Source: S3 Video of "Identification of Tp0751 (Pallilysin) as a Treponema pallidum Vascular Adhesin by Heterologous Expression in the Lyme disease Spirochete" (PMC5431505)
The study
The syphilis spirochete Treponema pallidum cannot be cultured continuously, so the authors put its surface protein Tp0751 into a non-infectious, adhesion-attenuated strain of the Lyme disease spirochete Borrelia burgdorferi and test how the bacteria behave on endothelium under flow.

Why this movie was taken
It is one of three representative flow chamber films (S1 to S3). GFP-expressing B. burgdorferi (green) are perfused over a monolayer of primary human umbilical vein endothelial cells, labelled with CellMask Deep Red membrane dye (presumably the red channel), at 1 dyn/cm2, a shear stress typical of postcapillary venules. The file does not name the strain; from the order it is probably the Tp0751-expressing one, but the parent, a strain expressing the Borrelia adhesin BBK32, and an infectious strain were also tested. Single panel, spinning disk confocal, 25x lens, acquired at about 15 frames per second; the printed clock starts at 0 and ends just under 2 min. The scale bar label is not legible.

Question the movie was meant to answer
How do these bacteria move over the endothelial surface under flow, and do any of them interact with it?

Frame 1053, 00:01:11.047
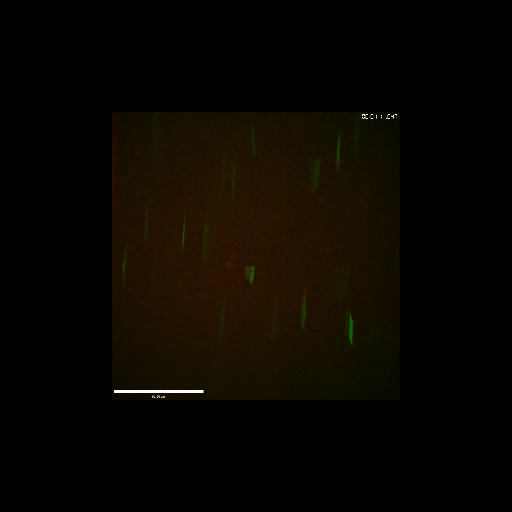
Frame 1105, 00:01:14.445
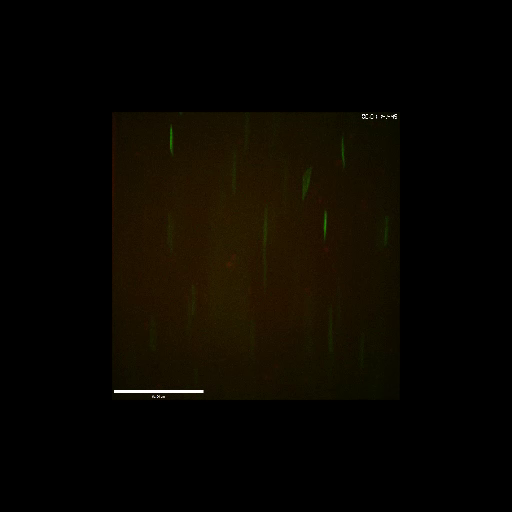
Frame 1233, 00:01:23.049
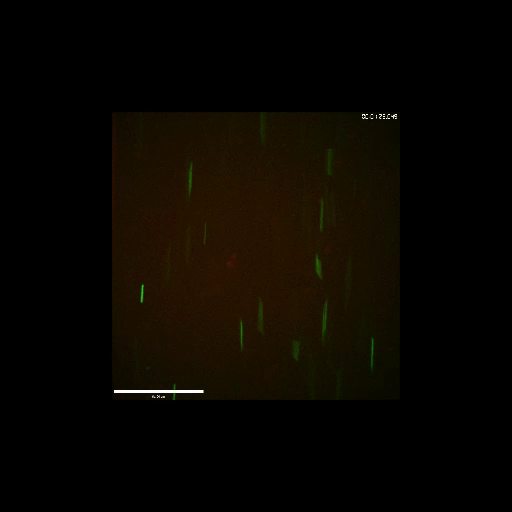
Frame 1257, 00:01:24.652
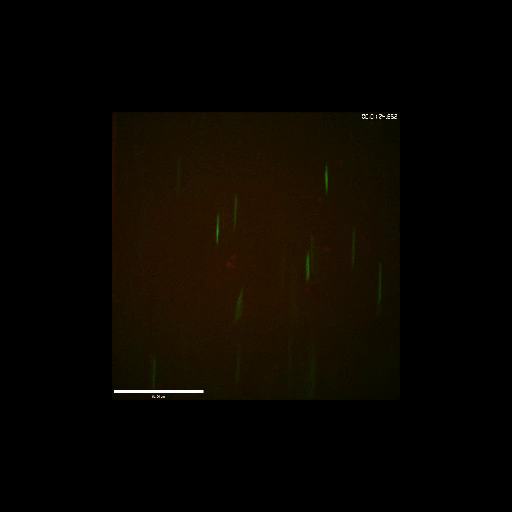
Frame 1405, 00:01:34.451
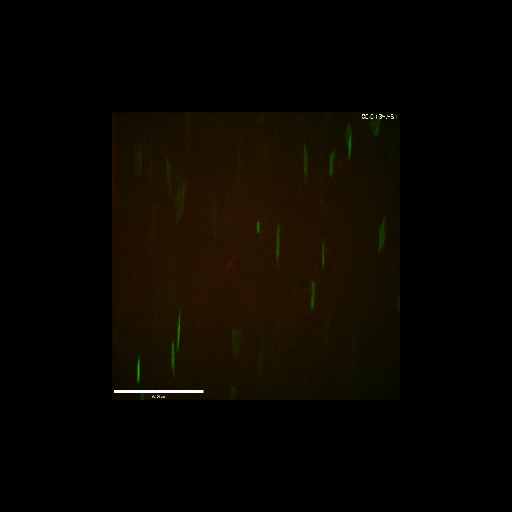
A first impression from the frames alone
A tiny body slows faster than passive settling of one bacterium easily explains. Seen: a compact dot keeps one lane for more than a second and slows from about two scale-bar lengths per second to under one; it looks much fainter at its expected position at the end. Inference: assuming a 50 to 100 µm bar and a shear rate near 100 per second, the fall in speed corresponds to a descent of very roughly half to one micrometre in about a second. A single slender bacterium slightly denser than medium should sediment more slowly than this, so the earlier 'sinking' reading needs help. Options are Brownian steps toward the wall, active swimming, a denser particle or round cell, extra wall drag close to contact, or weak rolling bonds. The dimming would fit movement out of the focal plane.

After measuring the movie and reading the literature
One drifting speck slows threefold near cells
A single tiny green speck carried over the cell layer slowed smoothly about threefold in two seconds; drifting towards the wall, where flow is slower, is the leading but unproven reading, because there is one track, an uncertain scale bar and no control.

One event is seen and its cause is untested. In the film of Tp0751-expressing Lyme spirochetes flowing over endothelium, most bacteria are long streaks too fast to link at the 0.2 s sampling available. One compact green speck stays in view for two seconds, frames 1207 to 1237, and slows steadily from 234 to about 70 pixels per second, 2.6 to 0.8 bar lengths per second. It is 1 of 9 linked tracks in S1-S3; the other 8 did not slow comparably. Reversed and shuffled frames gave no false tracks in this film, and other streak lengths stayed steady, so a pump slowdown is unlikely.

The dimming is mixed evidence. Brightness follows speed (Spearman 0.73), yet peaks mid-track when the body looks elongated, as in tumbling. All 7 comparable tracks fade near the bottom of the field, to 0.39-0.88 of earlier brightness; the speck falls further, to 0.29. Fading cannot be read as depth.

Near a wall, flow speed rises with height. At about 100 per second shear, inferred from the stated flow rate, the slowing means a descent of about 0.7 or 1.5 micrometres. The uncertainty is the scale: the caption says 37 micrometres, while stuck objects in S2 match the reported 16-18 micrometre cell length only with a bar near 86. The label is unreadable.

The first reader's physical point holds: one bacterium settling is too slow. Brownian steps can supply the distance with the larger bar, in 1-6% of simulated spheres of 0.5-1 micrometre radius. But under 1% were also as smooth at ordinary density, at best 2% if much denser, and none with the smaller bar. This counts against simple diffusion, though the model is crude and the event was hand-picked. Wall approach leads at about 40%; near-contact drag or weak bonds, surface relief, a dense particle and swimming remain open. The speck's path tilts slightly more than the other bodies, which leaves room for sideways drift.

No comparable track was found in S1 or S2, although inserted coordinates were always relinked; that tests linking, not detection, and one event says nothing about Tp0751. The source paper gives counts and mean velocities, not speed within a track. Its bead-control methods paper was not accessible. Full-rate tracking with a confirmed scale, beads and non-motile cells would decide. It is real, single and probably ordinary.

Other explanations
1. Near-contact drag or many weak short bonds, about 22%. For: smoother than Brownian; final speed (about 28 or 65 um/s) is in the paper's <100 um/s dragging class. Against: no pause, stop or jerk at 0.2 s sampling. Bonds under 0.2 s invisible; no control run.
2. Uneven cell surface or weaker local shear, about 18%. For: a smooth change. Against: threefold over 267 px (110-255 um) is large. No second slow body in that lane to test it.
3. Dense aggregate, debris or round form, about 10%. For: compact; a denser sphere raises the smooth-slowing rate to 2% at best. Against: still rare; no red signal of its own.
4. Swimming towards or across the flow, about 8%. For: tilt slightly steeper than 7 of 7 others. Against: body far shorter than a normal spirochete. Not testable without non-motile cells.
5. Artefact (pump, mislinking, repeats), about 2%: steady streak lengths, no repeated kept frames among 1180-1270.

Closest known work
Nearest opened: PMC5431505 (source; passages and Figs 1-4). Same film and the same speed classes, tethering >100 and dragging <100 um/s; it has no within-track slowing and no compact bodies. What is left as new is one time-resolved speed record of one dot. PMC2542414 (passages opened): live-venule tethering and dragging by transit time; same slow wall motion, different setting, no gradual slowing of a dot. PMC5082759 (passages opened): E. coli tracked in 3D in microfluidic shear, with flow speed resolved by height; supports reading speed as height, different organism, no such event found in those passages. PMC10434219 (passages opened): intravital adhesins, nothing relevant. PMC12198726 (search abstract only): simulated particle near a wall in shear. Ref 29 (Ebady et al., bead controls) could not be opened, so the most relevant comparison is missing.

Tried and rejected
Two stricter linkers found only the dot in S3; the looser one found 5 more S3 tracks and 3 in S2, none slowing comparably. Dimming as proof of sinking out of focus: not accepted, since 7 of 7 comparable tracks dim at the bottom, though the dot dims most. Pump slowdown: rejected on streak lengths. Sideways jitter gave 0.3-1.9 um2/s depending on bar: too noisy to size the body. Settling of a slender cell: rejected as sole cause. Stuck-cell script failed once, rerun. Not run: pixel-level insertion of the dot.

